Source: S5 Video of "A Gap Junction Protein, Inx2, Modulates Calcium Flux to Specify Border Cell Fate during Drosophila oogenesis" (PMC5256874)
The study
The authors work on egg chambers from the Drosophila melanogaster ovary, in which a layer of somatic follicle cells surrounds 16 central germ line cells (15 nurse cells and an oocyte). They test what the gap junction protein Innexin 2 does in the follicle cells, using RNAi, mutants, drugs and live imaging.

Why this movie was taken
It is the untreated recording of one living egg chamber, made before incubation in 2 mM 1-octanol, a gap junction-uncoupling agent; the same egg chamber was filmed again afterwards (another movie). Genotype Actin-Gal4; UAS-GCaMP6: the calcium sensor GCaMP6 (green, brighter when free calcium rises). Two panels show the same field: left, green over the Nomarski transmitted-light image; right, green alone. Confocal imaging in live imaging medium, 67 frames about 5 s apart; the printed clock, in minutes, runs from 0.000 to 5.501. Scale bar 50 µm.

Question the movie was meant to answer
Before any drug, what does free calcium do over time in the follicle cells, and where?

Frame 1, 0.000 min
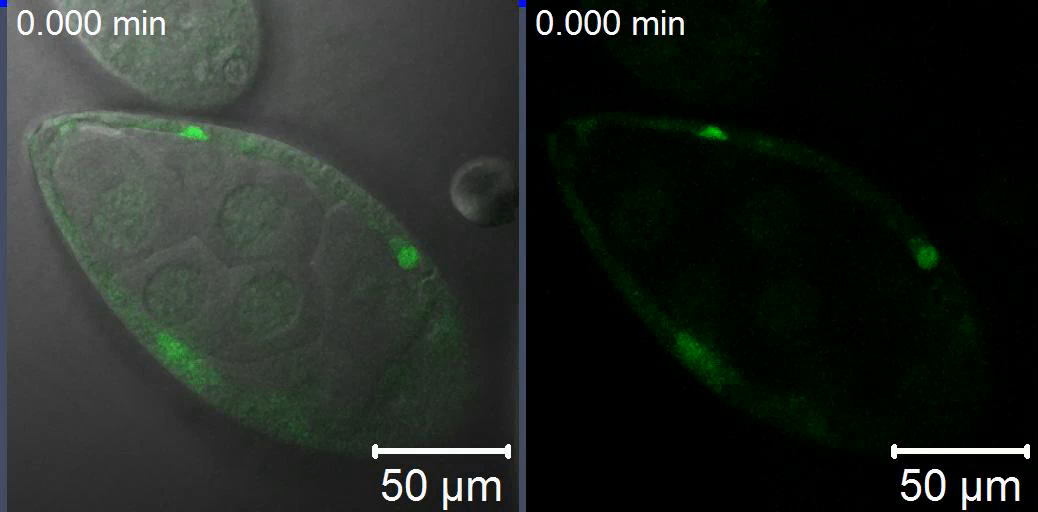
The follicle cells form a one-cell-thick epithelium around the germ line, here nurse cells with large nuclei and, toward the blunt posterior end, the oocyte; the chamber's size of roughly 200 µm and its layout suggest about stage 8 to 9. Follicle cells pattern, nourish and eventually enclose the oocyte in eggshell. They keep cytosolic calcium low by pumping it into the ER and out of the cell, so opening of ER channels such as the IP3 receptor can raise it within seconds. In other epithelia, innexin or connexin channels let IP3 or calcium pass to neighbours, turning one cell's release into a shared event. The later octanol treatment will test that coupling; this recording supplies the baseline.

At this moment most follicle cells sit at a low GCaMP6 signal, while a few stand out: a single flattened cell over the anterior nurse cells, a rounded cell on the same flank near the oocyte, and a broader patch, probably several neighbouring cells, on the opposite flank. Calcium is therefore probably uneven across the epithelium, but one frame cannot separate a transient from stronger sensor expression or a damaged cell. The dim germ line is not evidence of low calcium, since UAS transgenes often express poorly there.

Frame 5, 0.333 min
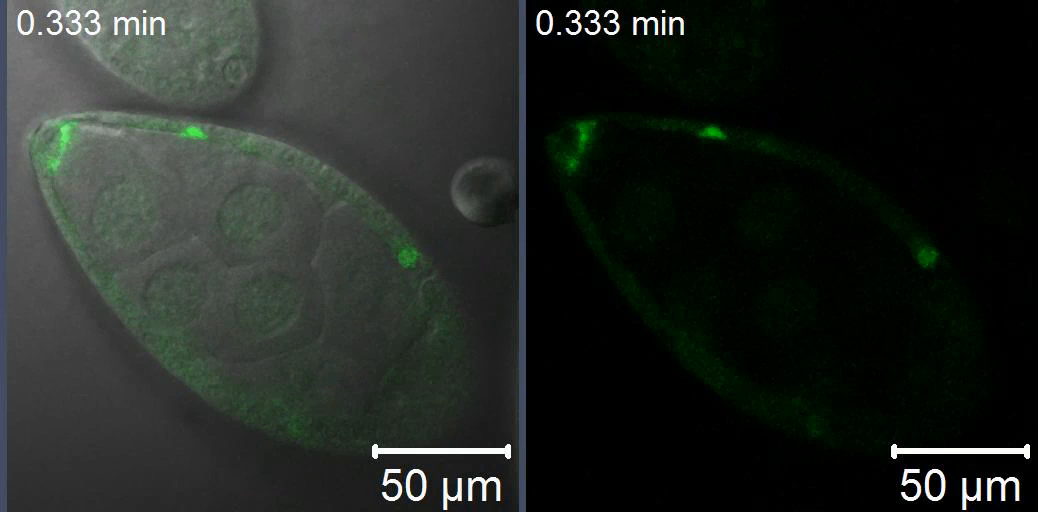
The follicle cells are producing separate, short calcium transients. In the flank patch, calcium fell steadily to near the level of its neighbours over about 15-20 s, so that patch was a transient and not simply stronger sensor expression. Calcium pumps returning the ion to the ER and out of the cell probably drive this decline.

Anterior follicle cells then fired: GCaMP6 stayed low at the tip until 0.250 min, then rose sharply within one 5 s interval in a band bordering the nurse cells. Such a fast rise with slower recovery suits channel opening, probably ER release through IP3 receptors. The band probably spans several cells, possibly coupled, but they lit up too quickly to show whether calcium spread between them. The flank between the two sites stayed dim, so no wave linked them in this plane.

The flattened anterior cell stayed almost as bright as at the start, while the rounded cell near the oocyte lost about a quarter of its signal but remained clearly raised. The rounded cell may therefore have been caught partway through its own recovery; sustained calcium, high expression or damage remain possible for both.

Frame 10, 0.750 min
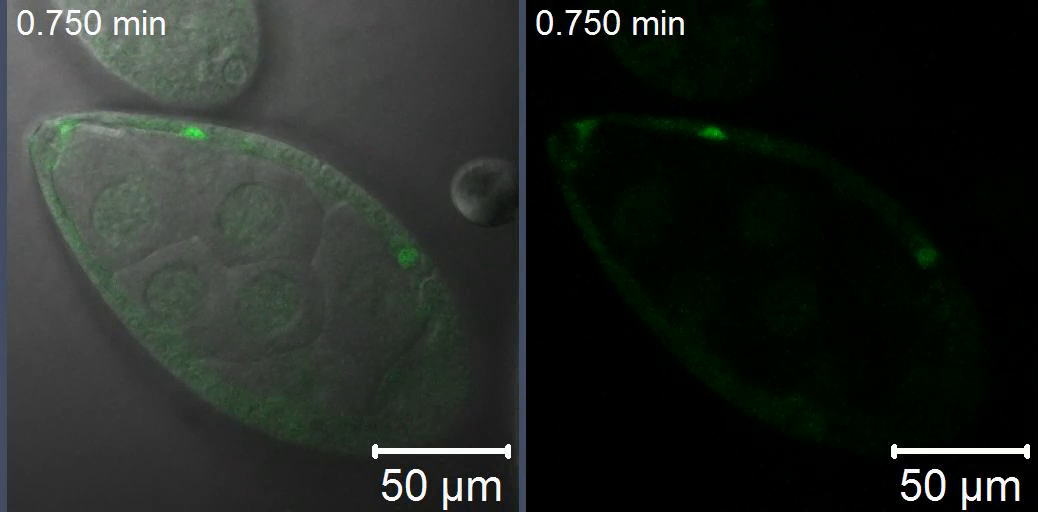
The anterior follicle cells are recovering from their transient, which peaked at slightly different times along the band. By 0.416 min, GCaMP6 had fallen through the middle and far end of the band while rising further in the corner nearest the flattened cell. That corner then dimmed sharply by 0.500 min and more slowly afterward. The offset of about 5 s over 10-15 µm would fit calcium or IP3 passing between coupled cells, but separately timed release in neighbours or uneven release within one cell would look the same.

Recovery is fast but incomplete. Pumps probably cleared most of the calcium once ER release weakened, yet at 0.750 min the corner still sits about 1.6 times, and the rest of the band about twice, above the level before firing. A little continued release or slow calcium entry could hold it there.

The rise did not travel onward along the flank, and no new site fired, so activity here stayed local. The flattened cell remains bright. The rounded cell has lost about half its starting signal but is still raised, so it looks more like a slowly recovering cell than one with high sensor expression alone.

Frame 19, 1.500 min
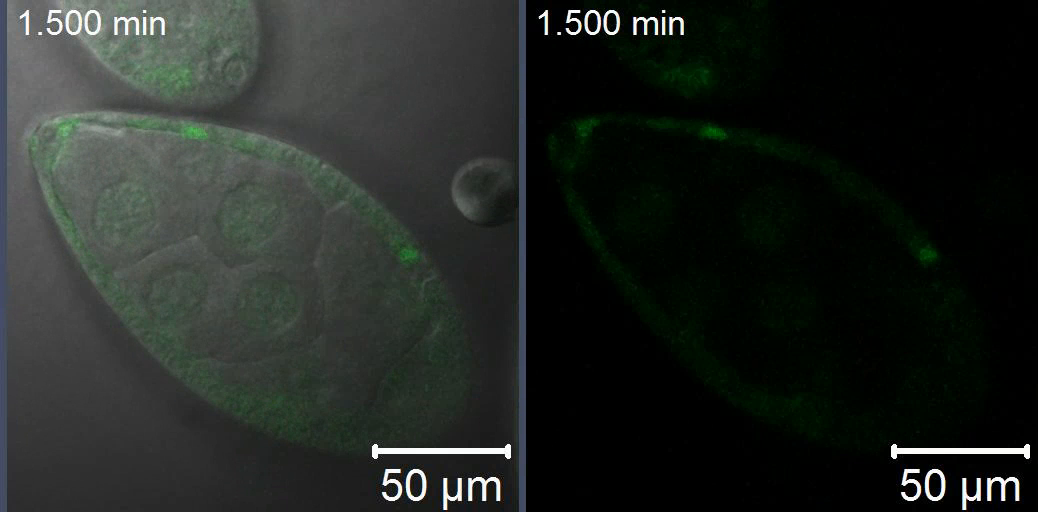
The main egg chamber's follicle cells are in a quiet phase, with calcium staying low around most of the epithelium and no new transient in this plane. The anterior cells have not returned fully to rest: more than a minute after firing, the corner is still about 1.5 times and the band nearly twice its level before the transient. The corner was already the brightest part beforehand, so it may also carry more sensor, but the step upward suggests calcium settling at a higher level.

The neighbouring egg chamber fired instead. Its GCaMP6 signal stayed low through 1.250 min, rose in a small focus at 1.333 min, then brightened and widened to roughly 20-25 µm by 1.500 min, extending toward its rounded end. The patch probably covers several follicle cells cut near the surface. Growth over about 10 s would suit calcium or IP3 passing between coupled cells, although staggered release in neighbours remains possible. The facing follicle cells of the main chamber did not respond, as expected of separate epithelia, so the trigger was local.

The flattened anterior cell has dimmed by roughly a third or more since 0.750 min while nearby cells held steady, so bleaching is an unlikely cause and slow calcium recovery fits better. The rounded cell remains raised.

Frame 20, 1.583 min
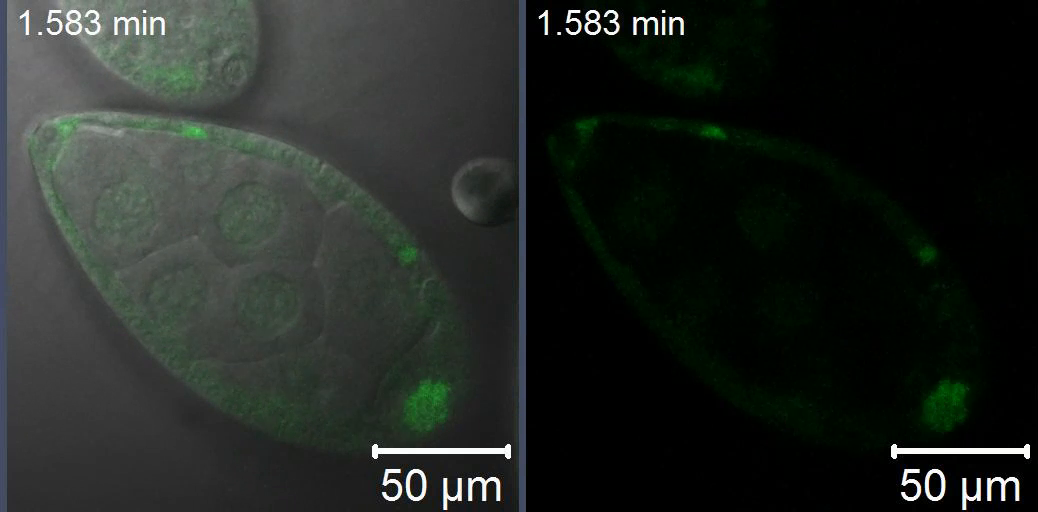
The posterior follicle cells have now fired a transient. Calcium beside the oocyte at the posterior end was low at 1.500 min and high 5 s later, in a patch about 15-20 µm across. At this stage follicle cells here are only several micrometres wide, so the lobed, sharp-edged patch probably outlines a small group of whole cells seen partly face-on. The oocyte itself is an unlikely source, being much larger and probably expressing little sensor.

The group probably opened ER channels almost together. IP3 or a regenerative calcium wave could cross gap junctions over this distance within one interval, but a shared trigger would look the same. The abrupt border suggests that the signal failed to recruit the surrounding cells, at least so far.

The rounded cell on the nearby flank shows no matching rise, and the flanks stay low. The neighbouring chamber's patch is still as bright as 5 s earlier and reaches slightly farther toward its rounded end, so release there is being sustained rather than passing its peak.

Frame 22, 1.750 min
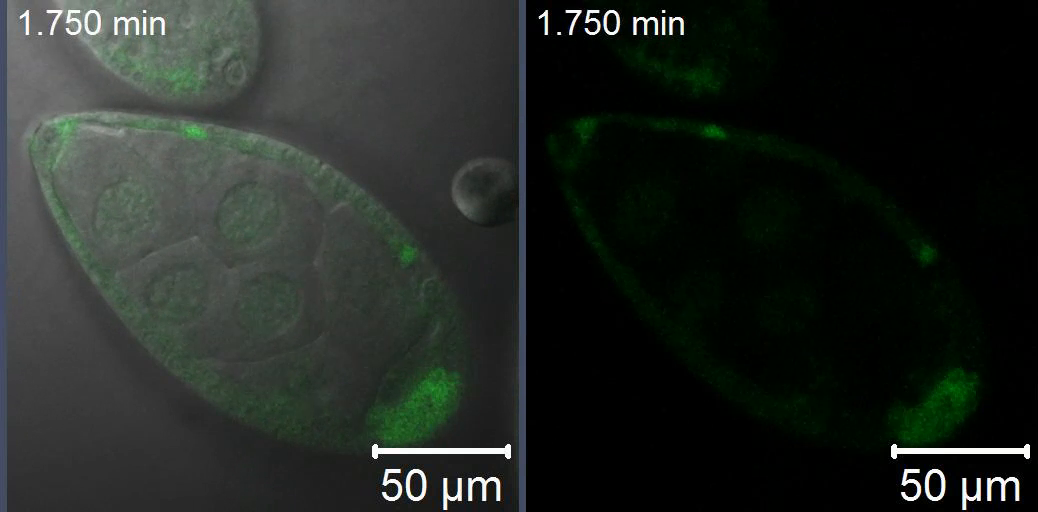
The posterior follicle cells are now passing their calcium rise along the epithelium, so my earlier view that the signal failed to recruit surrounding cells was premature. The active region grew from about 15-20 µm to roughly 30 µm in 5 s, spreading both ways. Over the next 5 s it reached about 40 µm, advancing mainly toward the flank opposite the rounded cell, while its other end stalled.

This ordered advance, at about 1-2 µm/s, fits gap junctions passing IP3 or calcium that triggers ER release in the next cells. Staggered independent firing is less likely but not excluded. The edge stays fairly sharp and the newly recruited cells are bright, hinting at renewed release rather than passive dilution. The first cells remain high, so pumps have not yet caught up.

The active region curves around the oocyte, supporting a follicle-cell source. The rounded cell did not respond, and the neighbouring chamber's patch remains raised.

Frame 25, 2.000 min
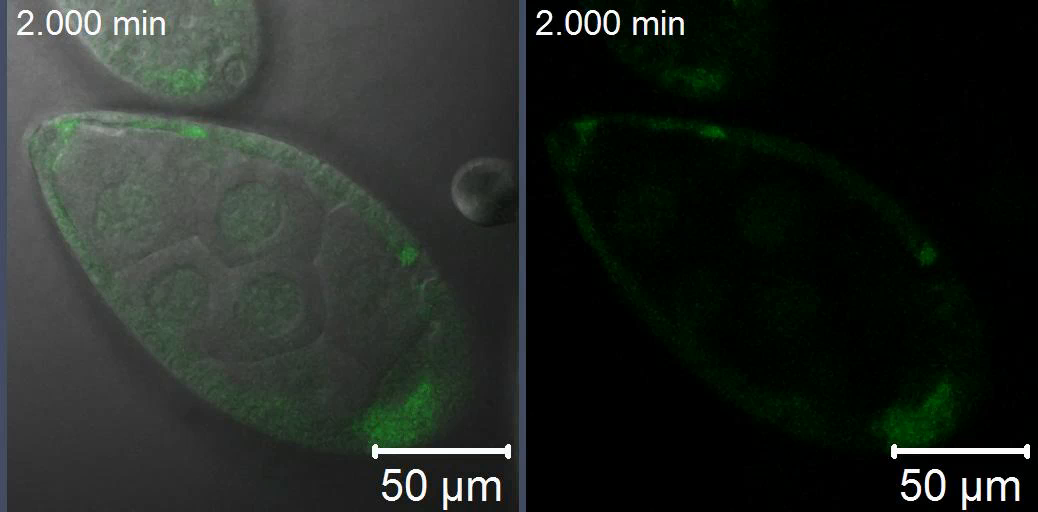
The posterior follicle cells have begun to recover while their calcium wave loses momentum. GCaMP6 fell first in the cells at the end nearest the rounded cell and along the outer margin, leaving a narrow active strip beside the oocyte. Pumps there are probably now removing calcium faster than ER channels release it. The strip could be later-recruited cells, or a slower-recovering apical part of the same cells, since follicle cells face the oocyte with their apical side.

The opposite edge barely moved for about 10 s, then crept roughly 5 µm along the flank, far slower than the earlier spread, and the newest region is dim. The relay may be failing as IP3 is diluted or degraded, or as the next cells respond less. Recovery behind a slowing front fits a travelling wave, although independently timed release remains possible.

The rounded and flattened cells stay bright, and calcium in the neighbouring chamber's patch remains raised.

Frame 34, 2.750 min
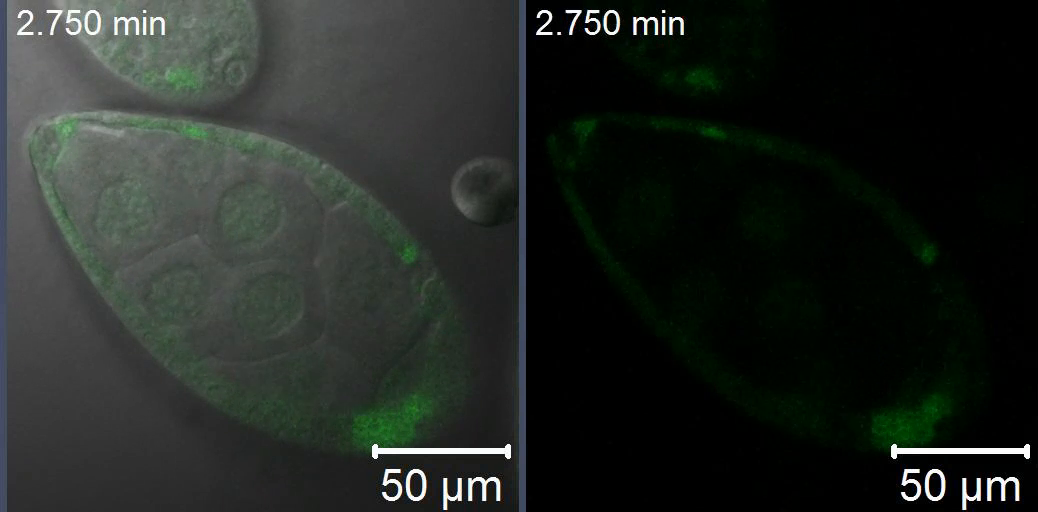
The posterior follicle cells on the flank side have stopped relaying calcium but still hold it high. The dim cells at the flank-side front filled in by about 2.17 min, and their straight, sharp edge then stayed put for over 30 s. My suggestion that the relay was already failing in those cells was premature: they responded strongly, but their neighbours did not. That edge probably follows cell borders, so too little IP3 may be crossing, or the next cells may be refractory or poorly coupled.

Cells within this one group differ in how long they stay active. Most of the first-active area, toward the rounded cell, lost half its rise within about 20-30 s, much as the flank patch did, whereas cells recruited later have now stayed high for up to a minute. The order of recovery therefore reflects different durations as well as different start times, and supports a travelling wave less than the order of recruitment does. The plateau probably reflects continued ER release or calcium entry balancing the pumps.

The neighbouring chamber's patch contracted to about 15 µm around a focus that was brightest near 2.5-2.6 min and is slightly dimmer by 2.750 min. The flattened cell has nearly levelled off, and the rounded cell fell slightly.

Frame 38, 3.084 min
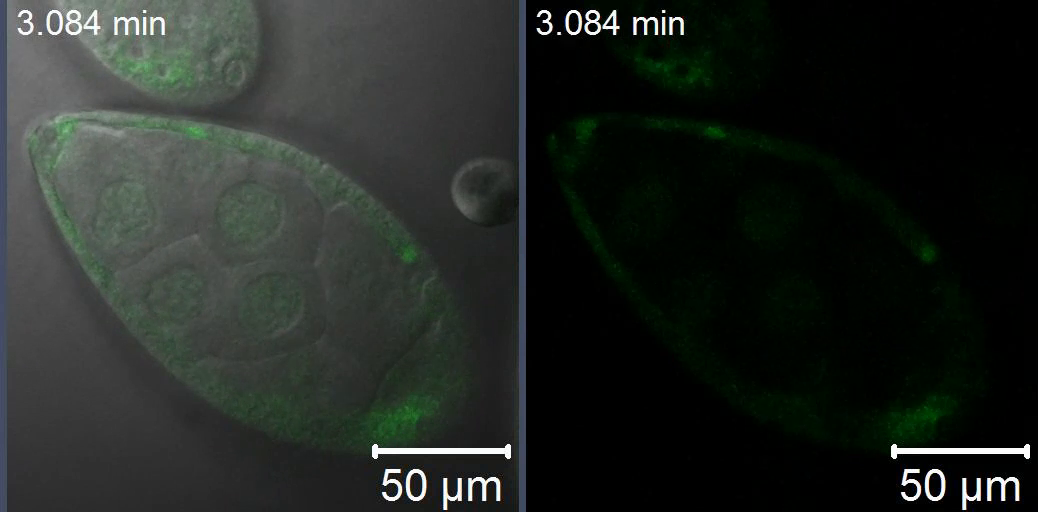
The posterior follicle cells have left their calcium plateau and are recovering, led now by the last ones recruited. GCaMP6 falls steadily from 2.833 min, and by 3.084 min the sharp flank-side edge has blurred and pulled back about 5 µm, leaving the brightest signal in a strip beside the oocyte. Pumps there now probably outpace a weakening ER release or calcium entry. The flank-side cells started last yet recover before the cells in the middle of the group, so they had the shorter response, and recovery order no longer follows recruitment order. A smaller dose of IP3 reaching the end of the relay would explain this. The cells beyond the edge never responded.

In the neighbouring chamber, calcium is spreading into new follicle cells. The compact focus dimmed slightly, then from 2.917 min GCaMP6 rose beside it and moved along the chamber's margin, away from its rounded end, by roughly 5-8 µm every 5 s, making the raised area about 30 µm long around dark round gaps that may be nuclei or vesicles. This ordered advance at about 1-1.5 µm/s resembles the posterior spread and fits IP3 or calcium crossing gap junctions. The rest of that chamber did not change, so a shifted plane is a less likely cause.

The rounded cell is slightly dimmer, and the flattened cell remains raised.

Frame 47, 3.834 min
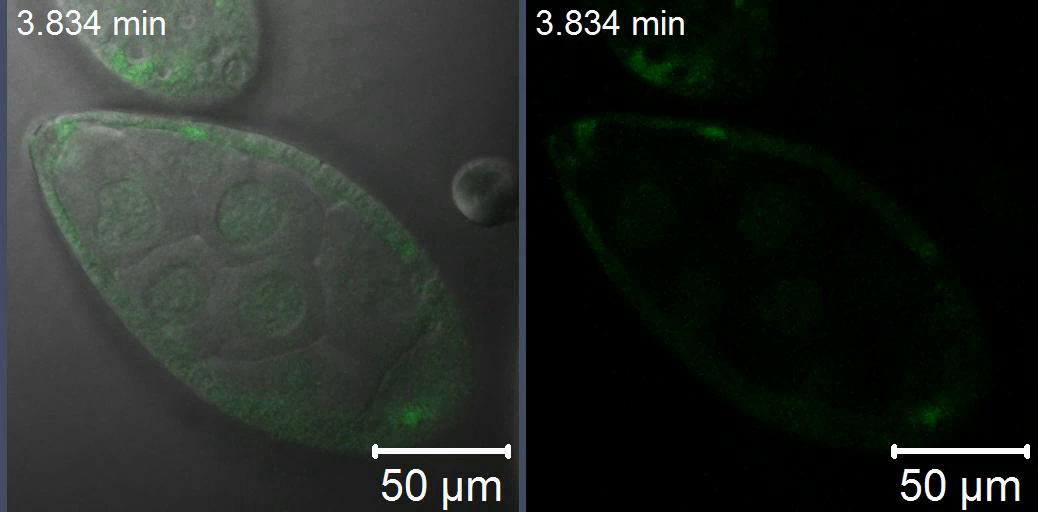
The follicle cells now show both very local signalling and the tail of the posterior wave. On the flank over the nurse cells, between the flattened and rounded cells, one spot about 8 µm long, probably a single cell, was low at 3.417 min, bright at 3.500 and 3.584 min, and back near baseline by 3.667 min. A brief opening of ER channels, then pumping, would explain this; its neighbours stayed low, so any IP3 or calcium crossing gap junctions was probably too little to trigger them.

The posterior group kept recovering, shrinking to a focus of about 10 µm beside the oocyte. That remnant may be one or two cells still releasing calcium, or cells with more sensor.

The rounded cell stayed raised until 3.667 min and then dimmed clearly by 3.834 min, which argues against high expression alone, although a slight focal shift could contribute. In the neighbouring chamber the newly recruited cells reached full brightness by 3.250 min and have held it since, while the cells that fired first are dimmer. That plateau of more than 30 s suggests continued release or calcium entry, as in the later posterior cells.

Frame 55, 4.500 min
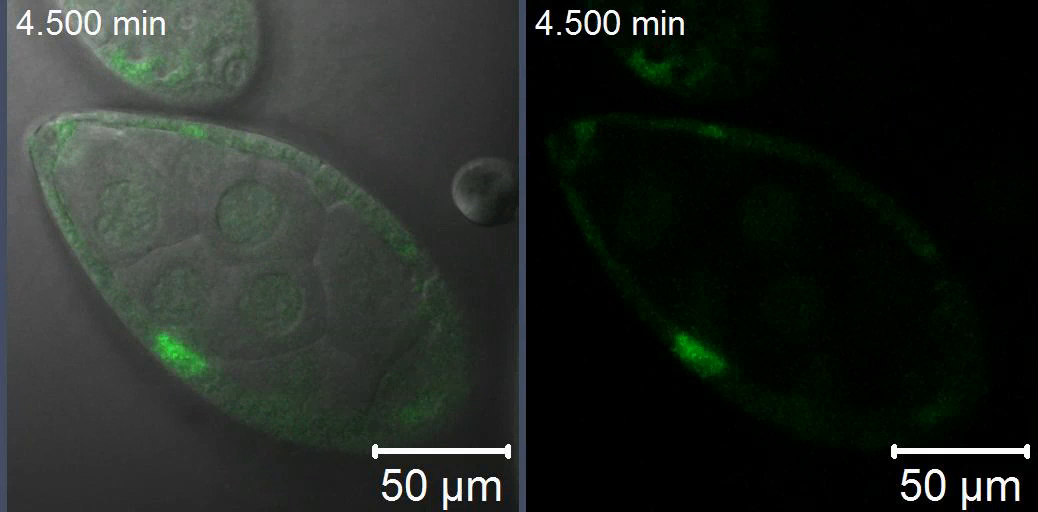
The follicle cells on the flank opposite the flattened cell have just fired a new transient, after the main chamber had started no new event for about a minute. Alongside the more posterior nurse cells, GCaMP6 was at baseline at 4.417 min and bright 5 s later, in a block about 20-25 µm long that fills the thickness of the epithelium, at the same place as the patch seen when recording began. The block probably contains a few whole cells whose ER channels opened almost together, through IP3 or calcium crossing gap junctions within one interval or through a shared trigger. A nurse cell could be that trigger: in chambers with the sensor in both tissues, nurse cell and adjoining follicle cell rises sometimes coincide (PMC8330916), but germ line calcium cannot be read here. Its neighbours on both sides remain low, and whether they will be recruited cannot yet be told.

The posterior group has nearly finished recovering. Its last focus had faded by about 4.1-4.25 min, so most of that remnant was lingering calcium rather than extra sensor, but it stays about three times its level before the wave. No activity linked it to the new site in this plane, suggesting a separate start.

The rounded and flattened cells stay only modestly raised. The neighbouring chamber's patch persists at a steady level, consistent with continued release.

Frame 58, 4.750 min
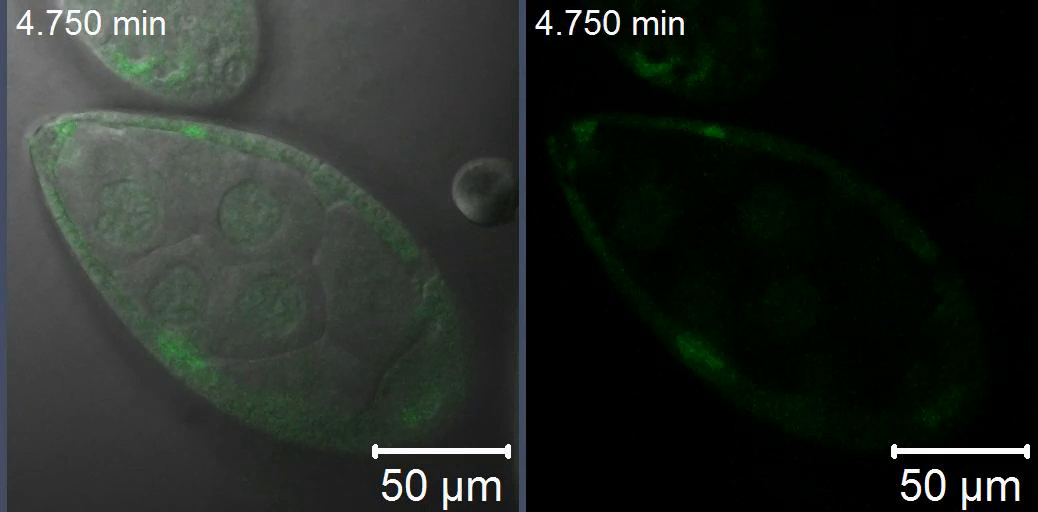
The flank follicle cells briefly recruited their neighbours, then cleared most of their calcium. By 4.584 min the raised GCaMP6 region had lengthened from about 25 to 35-40 µm, adding roughly one cell's length at each end, with the thin anterior extension dimmer than the core. That anterior cell was back near baseline 5 s later and the posterior one was fading, while the core stayed bright until it dropped sharply by 4.750 min.

The neighbours therefore responded last but recovered first, the reverse of the early recovery order in the posterior wave. A small dose of IP3 or calcium crossing gap junctions, too weak to trigger full ER release, would explain this, although brief independent release remains possible. The core's fall within about 15-20 s resembles the first flank transient, not the long posterior plateau, so pumps here probably met little continued release.

The rounded and flattened cells, and the neighbouring chamber's patch, changed little.

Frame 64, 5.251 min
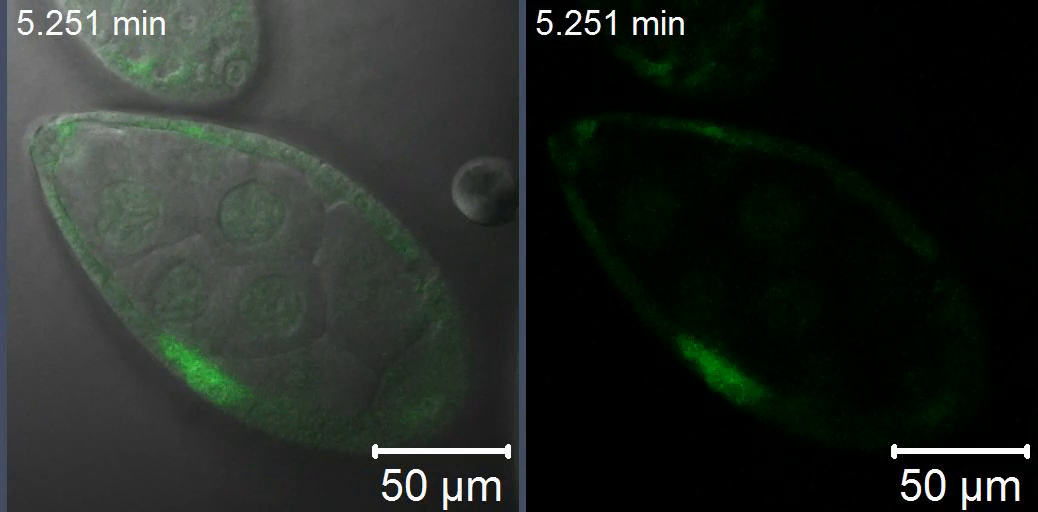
The follicle cells on this flank have fired again, so the site can repeat its signal in under a minute. The core calcium sank by about 4.9-5.0 min to a low level, still about 1.7 times that before the first firing, and stayed there until 5.084 min. At 5.167 min, GCaMP6 rose in a strip about 25 µm long, centred roughly 10 µm posterior to the earlier core but partly overlapping it. Five seconds later it was brighter, filled more of the epithelium's thickness and spanned about 40 µm, including the earlier core.

Both ends advanced at 1-2 µm/s, like the posterior wave, which fits IP3 or calcium crossing gap junctions and triggering ER release, although staggered firing remains possible. The overlap suggests that the cells' stores and release channels recovered within about 40 s of the first firing, before resting calcium was fully restored; that leftover calcium may even have made the channels easier to reopen. Posterior neighbours that responded only weakly before now fire strongly, so they were probably under-stimulated rather than unable to respond.

The neighbouring chamber's patch dims modestly, perhaps as release weakens, and the opposite flank stays quiet.

